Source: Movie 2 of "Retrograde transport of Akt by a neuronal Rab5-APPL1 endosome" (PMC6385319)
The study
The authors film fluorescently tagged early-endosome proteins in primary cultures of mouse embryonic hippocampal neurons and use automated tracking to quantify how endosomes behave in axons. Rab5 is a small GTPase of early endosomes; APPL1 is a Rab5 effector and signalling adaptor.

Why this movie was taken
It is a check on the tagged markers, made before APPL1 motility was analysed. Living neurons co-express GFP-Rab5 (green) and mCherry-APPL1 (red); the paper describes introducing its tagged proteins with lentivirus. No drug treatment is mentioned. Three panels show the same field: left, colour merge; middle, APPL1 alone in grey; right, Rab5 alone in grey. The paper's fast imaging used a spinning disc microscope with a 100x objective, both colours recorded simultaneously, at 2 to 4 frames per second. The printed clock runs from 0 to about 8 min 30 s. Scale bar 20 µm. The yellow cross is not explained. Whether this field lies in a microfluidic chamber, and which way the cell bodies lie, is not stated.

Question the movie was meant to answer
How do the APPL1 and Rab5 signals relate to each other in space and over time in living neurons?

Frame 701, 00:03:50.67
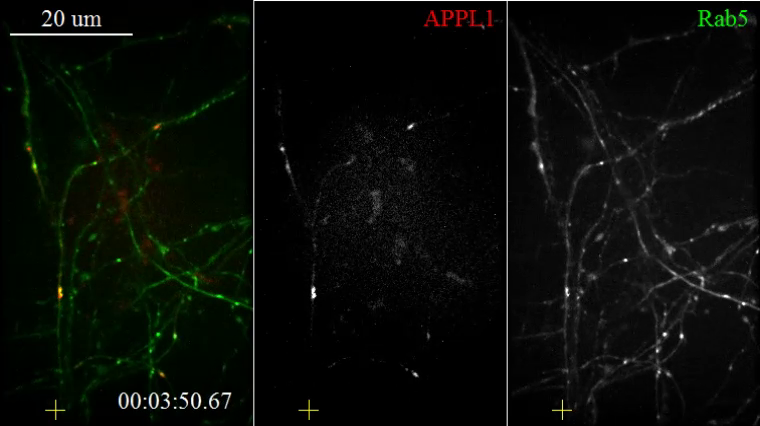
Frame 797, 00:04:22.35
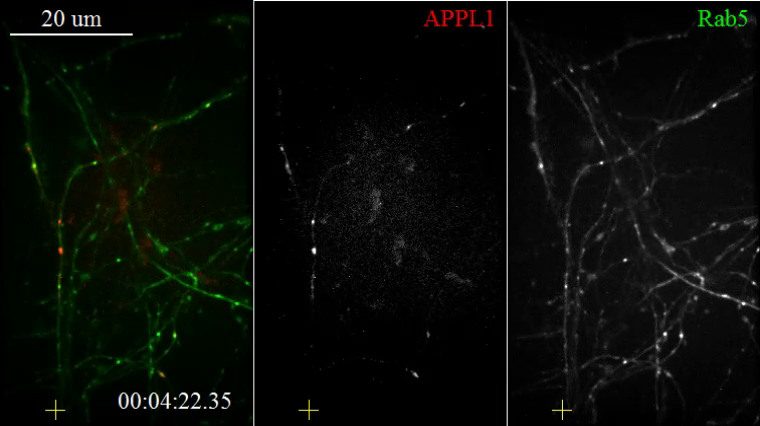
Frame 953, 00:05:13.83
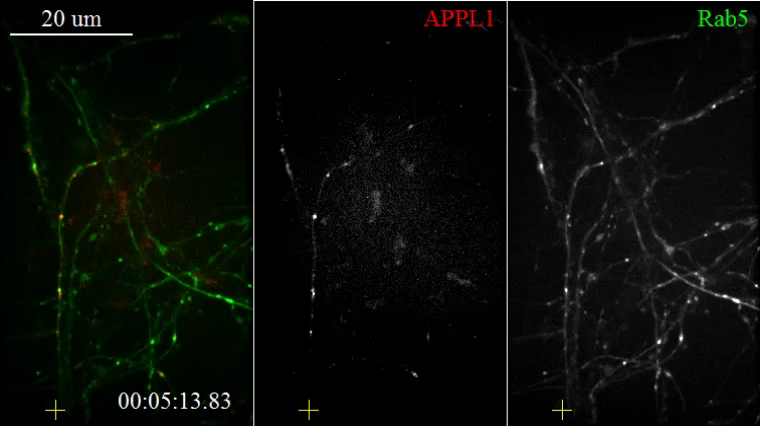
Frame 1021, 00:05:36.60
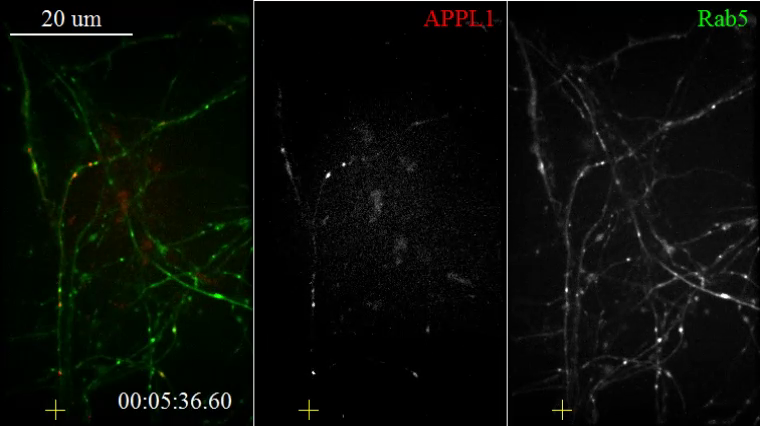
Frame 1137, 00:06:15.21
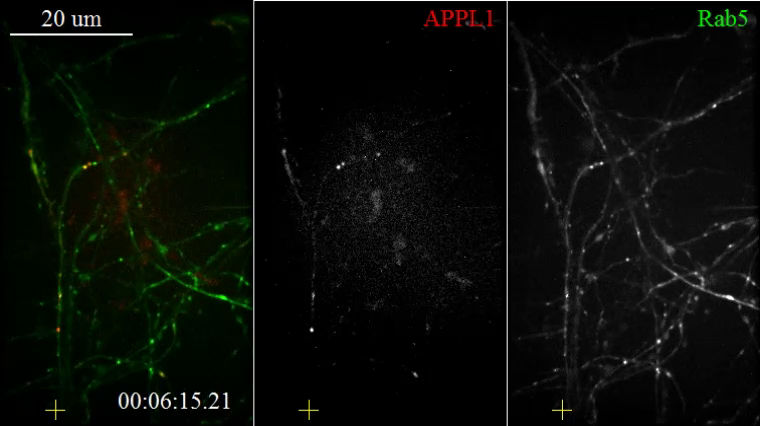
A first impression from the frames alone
Stalled endosomes tend to move again soon after another endosome reaches them. Frames: the leading endosome stalled from about 3:09 while its followers were still apart. The group first crept and then dispersed only after they closed up at about 3:51. The endosome waiting at the convergence was reached at about 4:57, and separate carriers were in the bend by 5:06–5:14. The Rab5-bright endosome, still for about three minutes, began to move at about 6:13, just as an APPL1 carrier arrived. Counterexamples: Rab5-bright endosomes beyond the bend stayed put while carriers passed. Inference: contact may restart a stalled organelle by sharing motors, pushing it or breaking a tether, so a queue could clear itself. Coincidence is possible with so few events.

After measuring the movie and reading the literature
Do arriving endosomes restart stalled ones? Not shown
In one neurite, two of three claimed cases show APPL1-bright endosomes leaving within seconds of another catching up, but the Rab5-bright endosome in the queue stayed behind and the third case began before any visible contact, so whether contact restarts a stalled endosome remains untested.

First, what is missing. The claim needs a blinded restart count across many axons, and a motor perturbation. Neither could be run here: one neurite was scored, unblinded. My automatic test missed a visible case, so its null result is weak.

The claim is that a stalled endosome tends to move soon after another reaches it. I straightened the bent neurite into APPL1 and Rab5 kymographs.

Two of the three named events have the right timing, for APPL1 only. In the queue, followers close on the parked leader at frames 694-715 and APPL1 spots leave from 720. But the parked spot held at least two organelles: at 592-608 Rab5 slipped 5 px while APPL1 stayed. After departure the Rab5-bright organelle remained until about 1132. At the convergence a waiting spot was reached at about 897 and one spot left about 4 s later; two others stayed 10-25 s more and left without a new arrival.

The third event fails. The Rab5-bright organelle starts backwards at 1132-1135 with the bright carrier 6.4 um away; a faint APPL1 spot brightens beside it only then or just after. Two or three earlier contacts left it still.

Rates point both ways. Automatic tracks: 4 restarts in 85 s after arrivals versus 19 in 893 s, p=0.13, including an identity swap. Curated: 5 in 44 s versus 20 in 956 s, p=0.004; 5 of 7 pauses with an arrival ended within 10 s. Randomising arrivals within the same pauses gives p=0.02 for 10 s but 0.30 for 20 s. Against my reading, too, a Rab5-bright organelle at s~394 shifted 4-5 px and came back 6-8 s after a contact. That most restarts had no visitor proves little, because most paused time had none.

In movie 3, 0 of 2 static spots restarted as a carrier passed; no other movie could be scored.

My reading, about 65%: stop-and-go carriers share pause sites, so catching up and leaving coincide. A contact effect on APPL1 carriers stays open at about 18%. Mechanism is untested.

The source paper uses this movie for marker validation; Figs 1, 3 and 4 show pauses and crossings without contact analysis. Figs 2, 5 and the supplement images were not opened. The nearest opened paper reports jams and collective motion in COS-7 cells; only an unproven contact-dependent restart rate in an axon would be new.

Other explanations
(1) Contact raises the restart chance of APPL1 carriers. For: events 1 and 2; curated restarts at s~260 (arrival 217, leaving 229), s~102 (686, 691) and s~242 (1020, 1040); checks. Against: arrivals at 1045 (no restart over 160 s) and 1455 (leaving 23 s later); automatic p=0.13; p=0.30 at 20 s; unblinded; one neurite; no perturbation. About 18%.
(2) Identity error: the newcomer passes through and the parked one stays. Seen for Rab5-bright organelles at s=122 and 266; the tracker swapped identity at 266. Against: three APPL1 spots in and three later out at s=122. About 10% as the whole explanation.
(3) A shared local cause frees neighbours together. Not testable here; about 7%.
(4) Drift, focus or repeated frames: rejected; static lines stay straight, frames do not repeat.

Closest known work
Nearest opened: PMC10645962 (passages), COS-7 cargo tracking. Same: cargoes jam, collide, and move in tandem or collectively. Differs: not axons or Rab5/APPL1; no contact-dependent restart rate in the passages read. Left as new: only that unproven rate.
PMC6823667 (passages), review: stationary cargo stalls arriving cargo; reservoirs can be mobilised. Same: local build-up. Differs: arrival leads to stalling, not restart.
PMC7873188 (abstract only): pausing at microtubule ends with a single rate constant; a non-contact explanation.
PMC9359993 (abstract only): kiss-and-run of Rab5 vesicles; contact without a motility claim.
PMC6385319: source paper.

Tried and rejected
APPL1 stripped from a single organelle at 720: not the simplest reading, since Rab5 and APPL1 had already separated by 5 px at 592-608. Rab5 gain by the organelle left behind (about 960 to 1,630-2,000): overlap and saturation prevent a conclusion. Apparent restart at s=266 at 541: identity swap. Apparent Rab5 move 266 to 258 at about 1460: a Rab5 peak remains at 266-267, so another organelle moved. First automatic arrival test (1 restart in 24 s) missed event 1 and was replaced; the second still missed event 2. Not run: blinded scoring, full frame rate, counts in movies 4 and Supp 1, motor inhibition.

